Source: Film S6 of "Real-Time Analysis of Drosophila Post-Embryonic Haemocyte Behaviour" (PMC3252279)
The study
The authors isolate circulating haemocytes (blood immune cells) from Drosophila larvae and white pre-pupae, keep them ex vivo on coated glass, and film their shape, membrane activity and movement. They also test haemocytes from mutants of the Rho-family GTPases Cdc42, Rac1 and Rac2, which regulate the actin cytoskeleton.

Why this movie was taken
It is the Rac2 example in the mutant series. The cells come from white pre-pupae homozygous for the loss-of-function allele Rac2Δ and were left to settle for 1 h at 25°C on 0.2% gelatine. In the paper, heterozygous Rac2Δ/+ cells are the control; they are not in this movie. Single panel, phase contrast, 63× oil objective, no fluorescent marker. The paper calls the cell's central part (nucleus and cytoplasm) the centroid region and the thin part around it the plasma-membrane region. Stated interval 15 s per frame; the caption says 80 frames but this file has 50, so total duration is uncertain. View cropped and enlarged; no clock or scale bar.

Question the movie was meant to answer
How do the shape, membrane activity and position of a pre-pupal haemocyte lacking Rac2 function behave over time on gelatine?

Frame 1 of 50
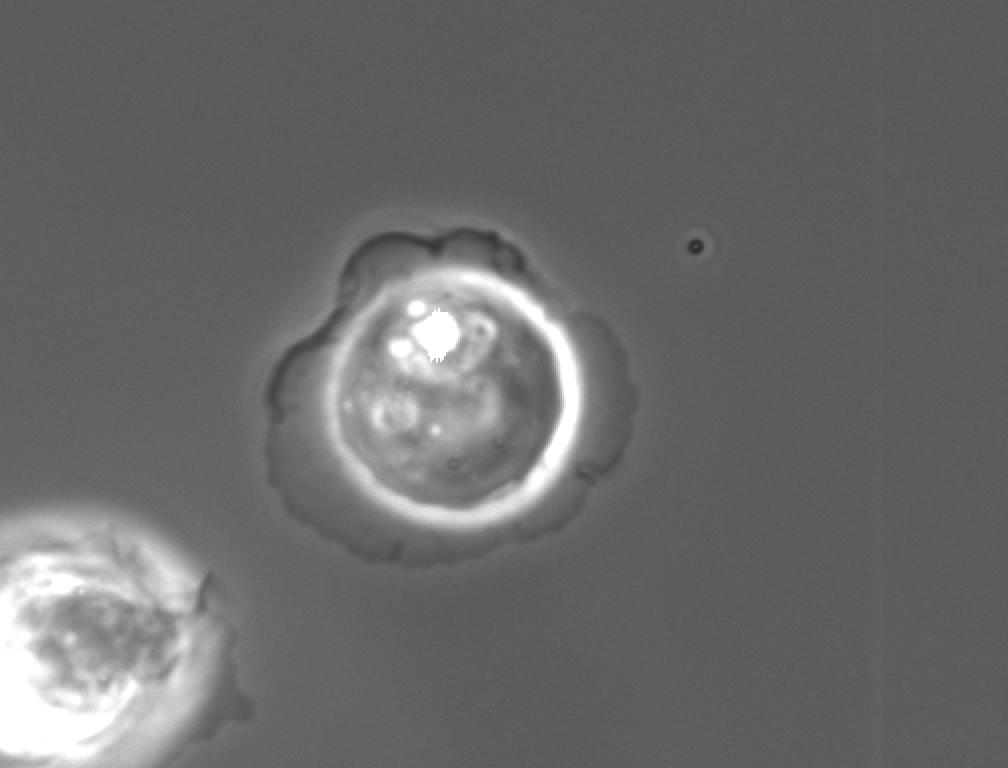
This is a macrophage-like blood cell, probably a plasmatocyte, taken from a fly at the onset of metamorphosis, when in normal animals these cells become motile and ruffle strongly (PMC3863427) and clear dying larval tissue. Such a cell spreads by building branched actin behind its edge membrane. Rac GTPases drive this through SCAR/WAVE and Arp2/3, integrin-type adhesions grip the substrate, and myosin and actin turnover pull the edge back. Rac1 and Rac2 cover for each other in embryos, but larval haemocytes need both to encapsulate parasitoid eggs (PMC3095607). Losing Rac2 therefore asks which of spreading, ruffling, polarity or travel Rac1, Mtl or Cdc42 can still support.

After an hour on gelatine, the central cell has attached and spread without Rac2, but only modestly. A thin, organelle-free skirt surrounds a centroid that remains tall and round, as its strong phase halo shows. The skirt is split into broad lobes by notches and nearly vanishes between some of them, so protrusion is probably organised locally, with no single dominant front. Dark, thickened margins on two neighbouring lobes suggest upfolded or ruffling membrane. Bright granules and ringed vacuoles crowd the centroid and may be phagocytic or storage compartments.

The partly visible neighbour is thicker and brighter, with a small, jagged skirt, so spreading varies between cells. One frame cannot show which edges are advancing, and without the heterozygous control none of this can yet be assigned to Rac2 loss.

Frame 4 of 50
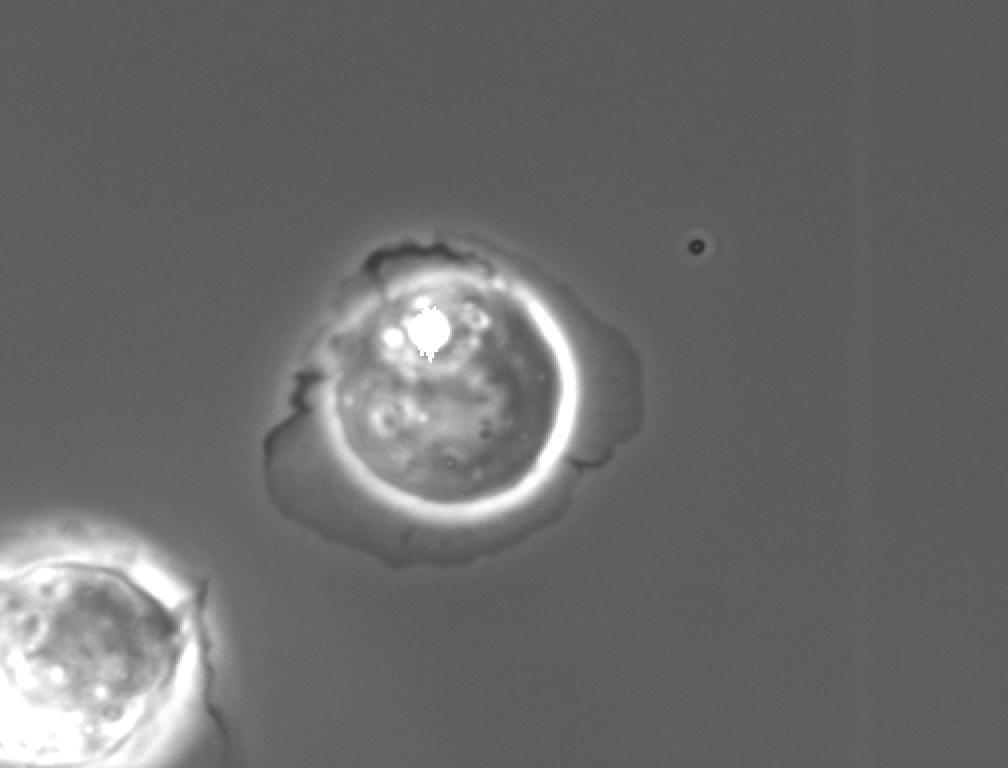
Without Rac2, the central cell is rebuilding its skirt rather than holding a static spread. In about 45 s at the stated interval, the upper part of the lobe on the neighbour-facing flank collapses almost to the centroid: its dark margin first kinks, then crumples into a jagged fold. The upper lobe, which also had a dark edge, draws in more slowly. This supports the earlier upfolding reading and suggests that these edges have lost their grip on the gelatine, so retrograde actin flow and myosin tension probably fold them back. Failed local actin assembly could look the same.

On the opposite flank, thin lamella fills the gap between two lobes and the margin edges outward, so protrusion continues there, presumably through Rac1 or another Rac. Retraction and extension are thus local and simultaneous, though retraction is ahead and the cell's footprint shrinks by roughly a tenth. The centroid shifts only slightly, toward the retracting side, so this asymmetry is not yet travel.

The neighbour also withdraws and folds its skirt, so the turnover is not unique to one cell.

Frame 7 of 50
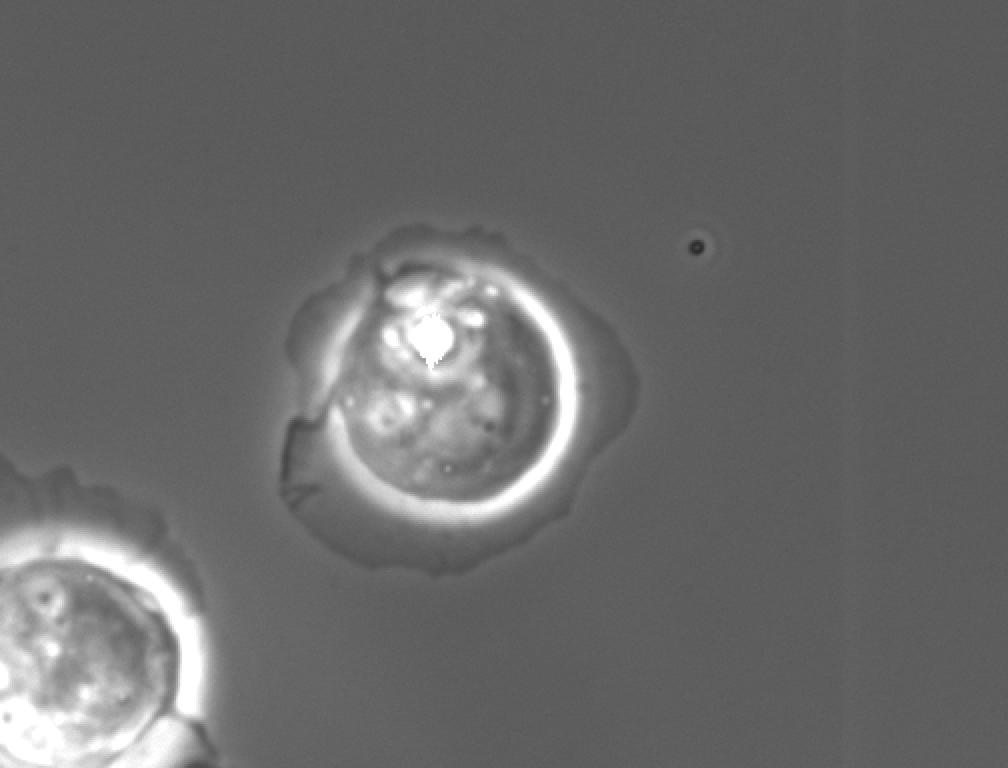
Without Rac2, the central cell quickly rebuilds the lamella it had just lost. Over about 45 s, thin, scalloped lamella spreads back over the collapsed flank and outside the dark fold of the upper lobe, while that fold is carried inward against the centroid. New edge forming outside a withdrawing ruffle suggests that retrograde flow clears the detached membrane as fresh branched actin, probably driven by Rac1 or Mtl, pushes beneath it. A lasting local failure of actin assembly now looks less likely. The bright oval body appearing behind the fold could be trapped fluid, as in macropinocytosis, or simply bunched membrane.

The remaining part of the neighbour-facing lobe keeps its dark edge, shortens, and by the end buckles into a wedge-shaped crease, as expected where contraction outpaces detachment. On the opposite flank, the notch smooths out with little net advance.

The neighbour also re-extends a broad, serrated skirt, mostly within 30 s. Both cells thus alternate retraction and protrusion, but the central cell's centroid barely moves: vigorous edge turnover, no travel yet.

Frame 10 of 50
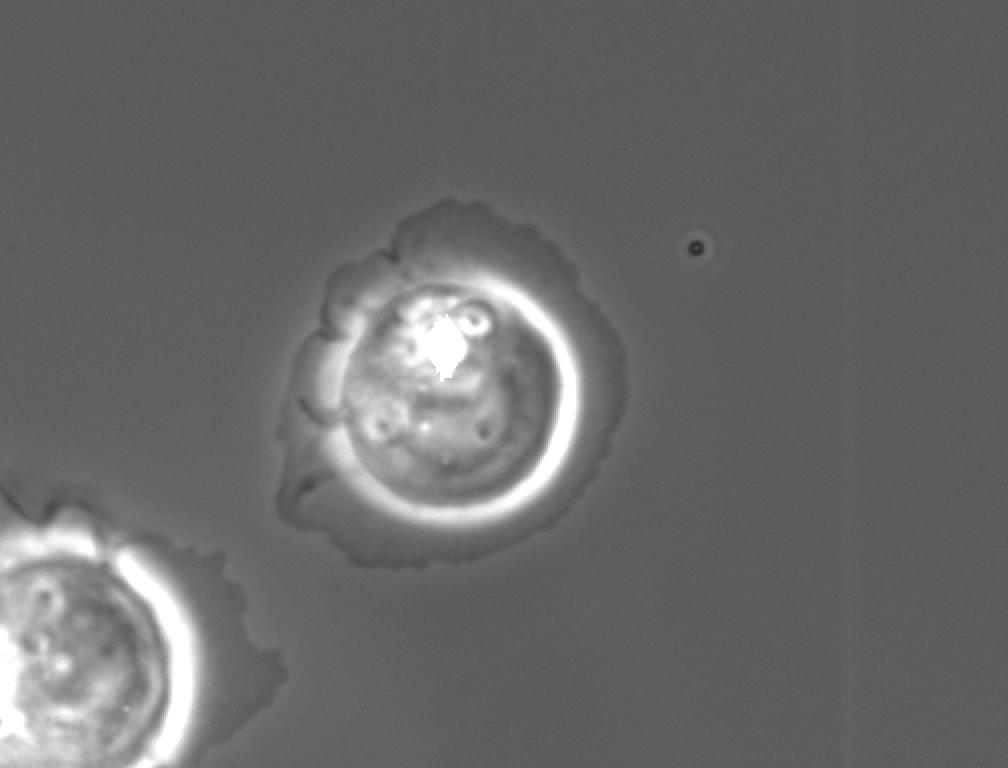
Without Rac2, the central cell now protrudes along much of its rebuilt flank. The scalloped lamella beyond the old fold widens into a broad, finely serrated sheet, so the earlier recovery was sustained, most likely by branched actin under Rac1 or Mtl. Advance is patchy: new notches cut the sheet beside the neighbouring lobe, probably where adhesion or actin assembly lags.

The buckled lobe stops shortening. Thin lamella fills the step beside it, leaving the wedge crease and a second dark fold inside the new margin, again as if fresh membrane spreads past detached ruffles. Meanwhile the opposite flank's blunt corner flattens and draws in slightly.

The bright oval body loses its distinct outline, and a ringed vacuole sharpens nearby. It could be a macropinosome, but an existing vacuole coming into focus fits equally well.

The neighbour folds its upper skirt while pushing a pointed lamella from the flank nearest the central cell, without touching it. The central cell's centroid rounds up but hardly moves, so protrusion still does not become travel.

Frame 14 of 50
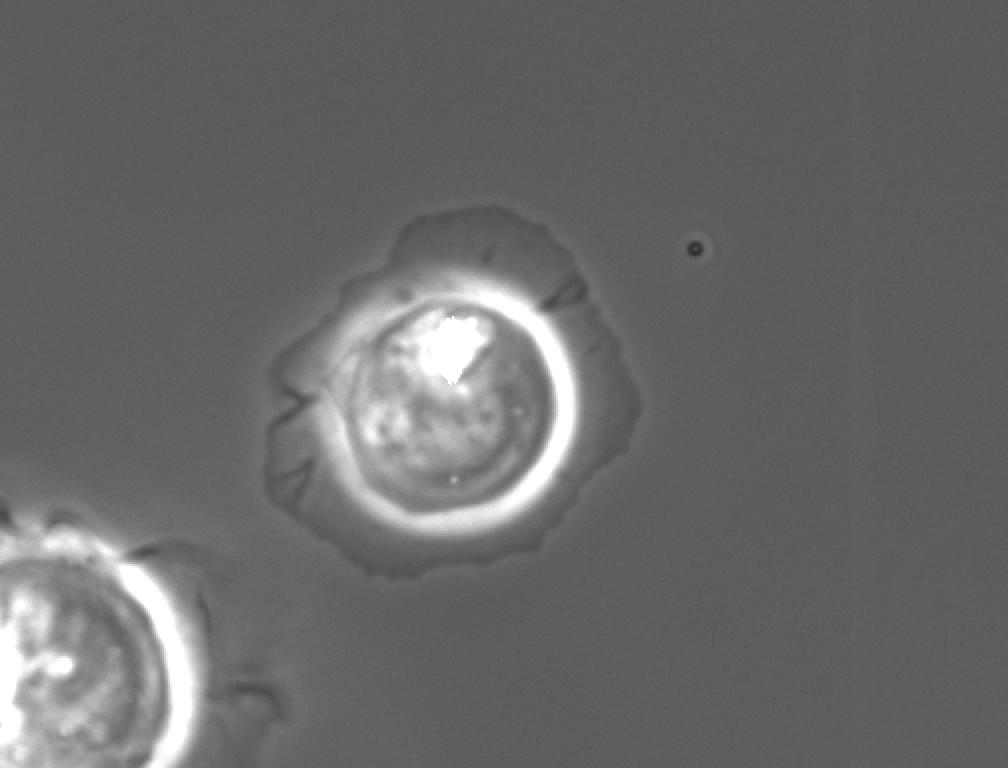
Without Rac2, the central cell redraws its lobe boundaries within a minute. On the recently collapsed flank, new lamella fills the two notches and their dark knot shrinks away, while the old curved fold is lost against the centroid. This continues the repair seen earlier, probably by Rac1- or Mtl-driven actin under membrane cleared by retrograde flow.

The previously smooth opposite flank now splits: a faint radial pleat steepens into a step, then a looped fold. Margin beside it draws in as a corner farther along pushes outward. Unequal advance and contraction probably buckle the sheet where its lobes meet; local loss of adhesion could do the same. A similar V-shaped cleft deepens on the repaired side.

The neighbour's sheet advances, becomes very faint, then creases into dark hooked folds, suggesting that it thins or lifts before withdrawing. The central cell's centroid shifts only slightly toward the neighbour, so the turnover still yields no clear travel. Its sharpened vacuole blurs into the granules again, leaving the macropinosome reading unsupported.

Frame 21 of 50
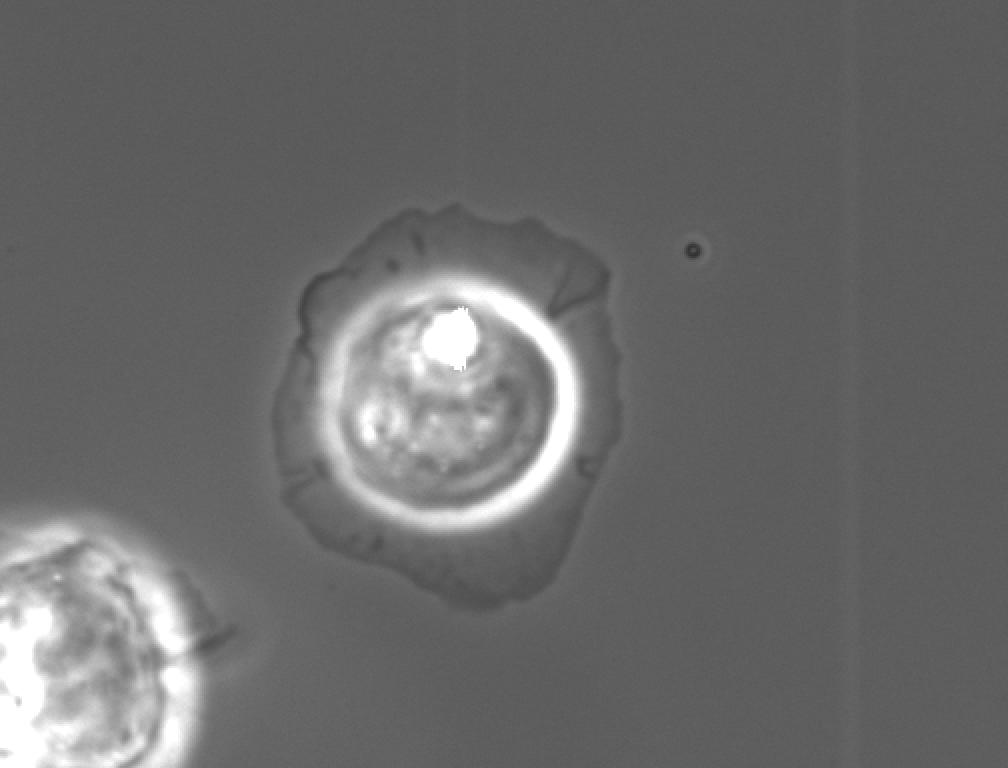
Without Rac2, the central cell moves its sites of protrusion around its perimeter within about 105 s at the stated interval. On the upper flank, new lamella first fills the step between two lobes, then part of that margin darkens and kinks, as if the fresh edge had lost its grip and folded. On the neighbour-facing flank, the V-shaped cleft closes and the fold beside it bunches into a dark knot, then mostly disperses as thin margin forms outside it. The corner on the far flank sharpens briefly but then withdraws, while a broad lobe pushes from the lower margin, mainly late.

Local Rac1- or Mtl-driven actin assembly and adhesion failure probably compete here without settling on one front. Assembly is ahead for now: the cell's footprint grows by nearly a tenth, so this is net spreading as well as a change of site. The looped fold persists as a wider pleat between lobes. The centroid rounds and drifts back slightly, but the cell does not travel.

The neighbour pulls its sheet back almost to its body, then regrows only a short, pleated fringe.

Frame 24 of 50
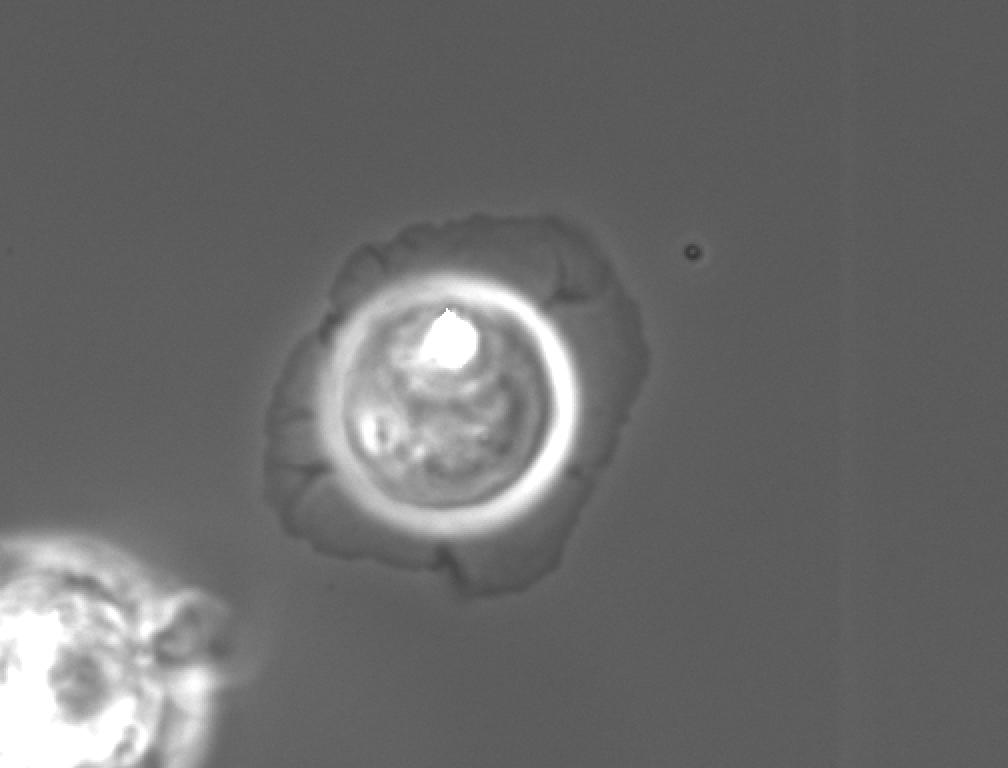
Without Rac2, the central cell now extends mainly on its far flank, away from the neighbour. In about 45 s, fresh lamella pushes outward there and smooths the corner, leaving the looped fold stranded inside the new margin as a fainter L-shaped pleat. This fits renewed branched actin assembly, perhaps through Rac1 or Mtl, beside a buckle that is relaxing.

The opposite upper flank loses ground: its dark, kinked margin draws in to a notch, as expected of an edge that had detached. The lower lobe also splits. A chevron-shaped crease appears within one frame and deepens into a step as the margin beside it withdraws. Pleats on the neighbour-facing flank lengthen with little edge movement. The centroid stays put, so protrusion has only shifted sides.

The neighbour's dark fold swells into a blurred, hollow-looking projection, then bunches into a rounded knob. The blur suggests membrane lifted off the gelatine, probably a curling ruffle; a bleb is also possible, and no internalised vesicle is evident.

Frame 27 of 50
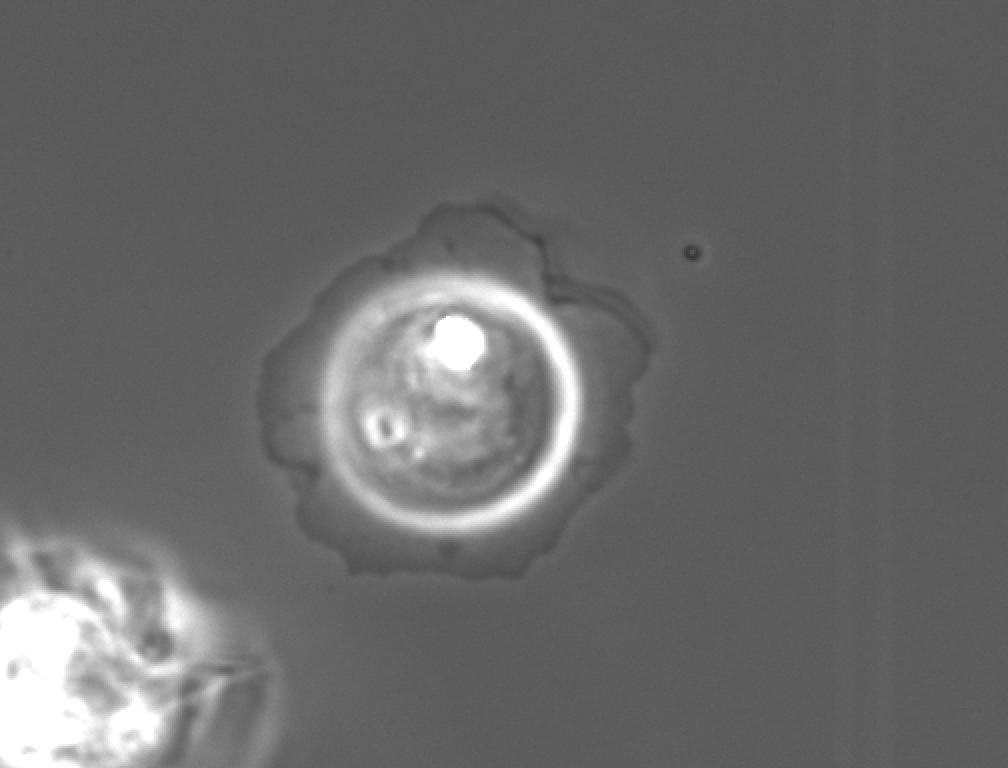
Without Rac2, the central cell loses the newest lamella on its far flank almost as quickly as it made it. The sheet spanning two lobes first grows so faint that the L-shaped pleat behind it looks like the edge, then within about 15 s it draws back into dark, doubled margins meeting at a deep notch. The fading probably means the sheet thins or lifts off the gelatine before tension folds it back. The pleat was therefore not relaxing, as I suggested, but marked where the sheet would give way.

Elsewhere, lamella fills the upper-flank notch and the lower chevron step, whose crease shrinks to a small dark remnant. Another Rac, perhaps Rac1, may sustain this repair. On the neighbour-facing flank, one pleat opens into a notch as margin beside it withdraws. The centroid stays put.

The neighbour's knob disperses as a broad, pleated sheet spreads nearby, favouring a ruffle over a stable bleb. A small dark, ringed body remains, but uptake is unproven.

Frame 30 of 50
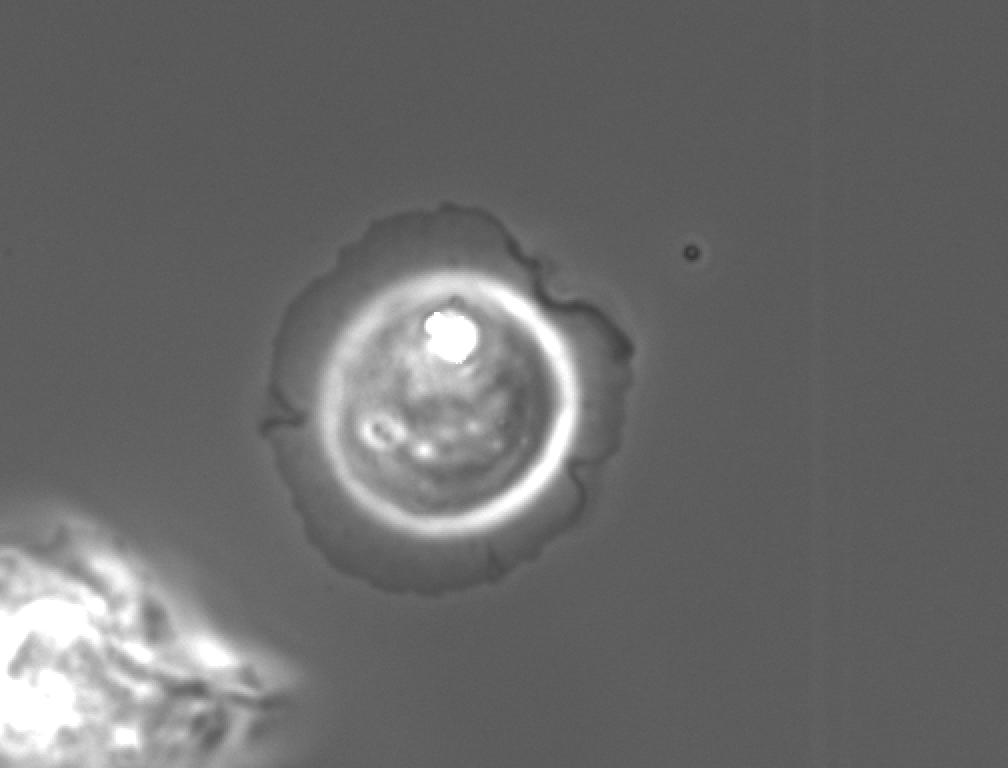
Without Rac2, the central cell now gains lamella on its upper and lower flanks while its far edge stays contracted. The upper and lower margins bulge outward over about 45 s and the last chevron remnant disappears, consistent with branched actin assembly, perhaps through Rac1 or Mtl. On the far flank, the doubled margins condense into one thick, dark edge that draws in slightly, probably as detached membrane is pulled together.

On the neighbour-facing flank, the notch fills within about 15 s. By the next frame, a hooked cleft has opened slightly above it, near an earlier faint radial pleat. As on the far flank, a pleat may mark weak adhesion or concentrated tension where the sheet later yields. Another cleft deepens on the lower far side. The centroid stays put.

The neighbour crumples its pleated sheet into a thick, pointed projection, probably by contraction. Its ringed body loses its outline, so uptake remains unsupported.

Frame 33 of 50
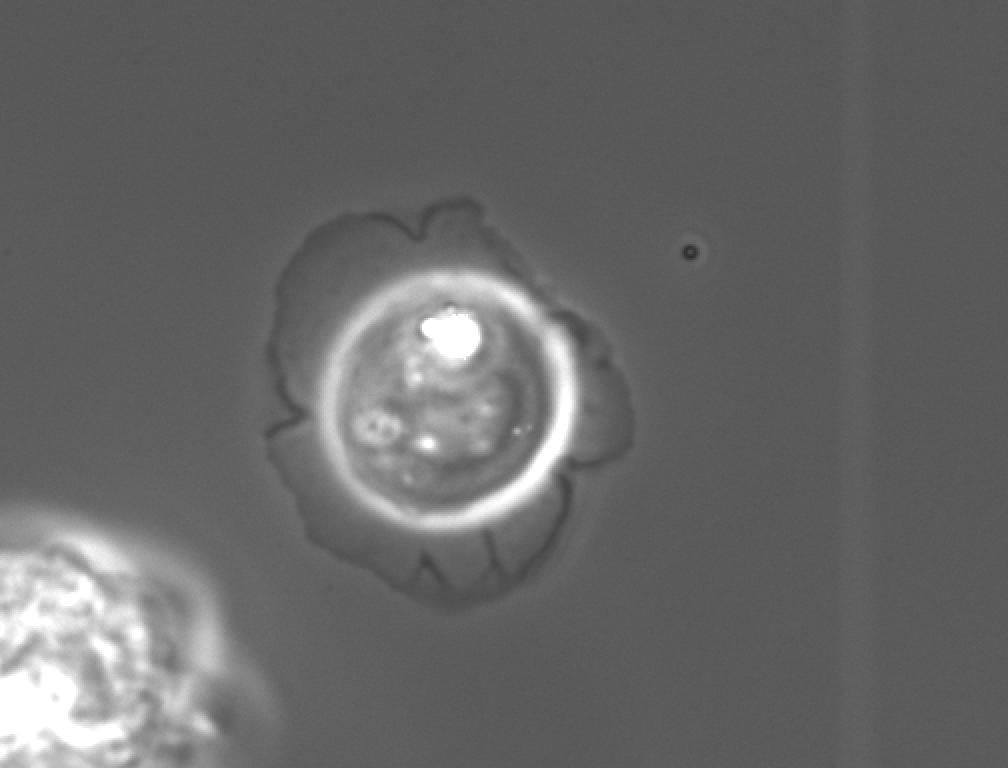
Without Rac2, the central cell's advancing upper skirt splits. Its smooth, outward-bowed margin in one frame is replaced in the next, nominally about 15 s later, by two dark-edged lobes around a V-shaped notch. No pleat is visible beforehand, so pleats may not mark every place where the sheet yields. This step is less certain than others, because resting debris and the centroid also jump and the illumination dips; a pause or lost frames could have hidden a slower split or a brief pleat. Contraction probably exceeds adhesion in the freshly extended sheet; a local pause in actin assembly is also possible.

The far edge recovers: thin lamella rounds out beyond its thick fold, which shrinks into a few dark remnants, as in the earlier repairs. Below it, the cleft reaches almost to the centroid as the adjoining lobe draws in. The lower margin creeps outward, yet a radial pleat lengthens and a chevron forms behind it, so the sheet buckles while still advancing. The neighbour-facing cleft sharpens but does not close, and the centroid shows no sustained shift.

The neighbour draws in and blurs its pointed projection while its body rounds up with a broader halo, which supports contraction with loss of grip.

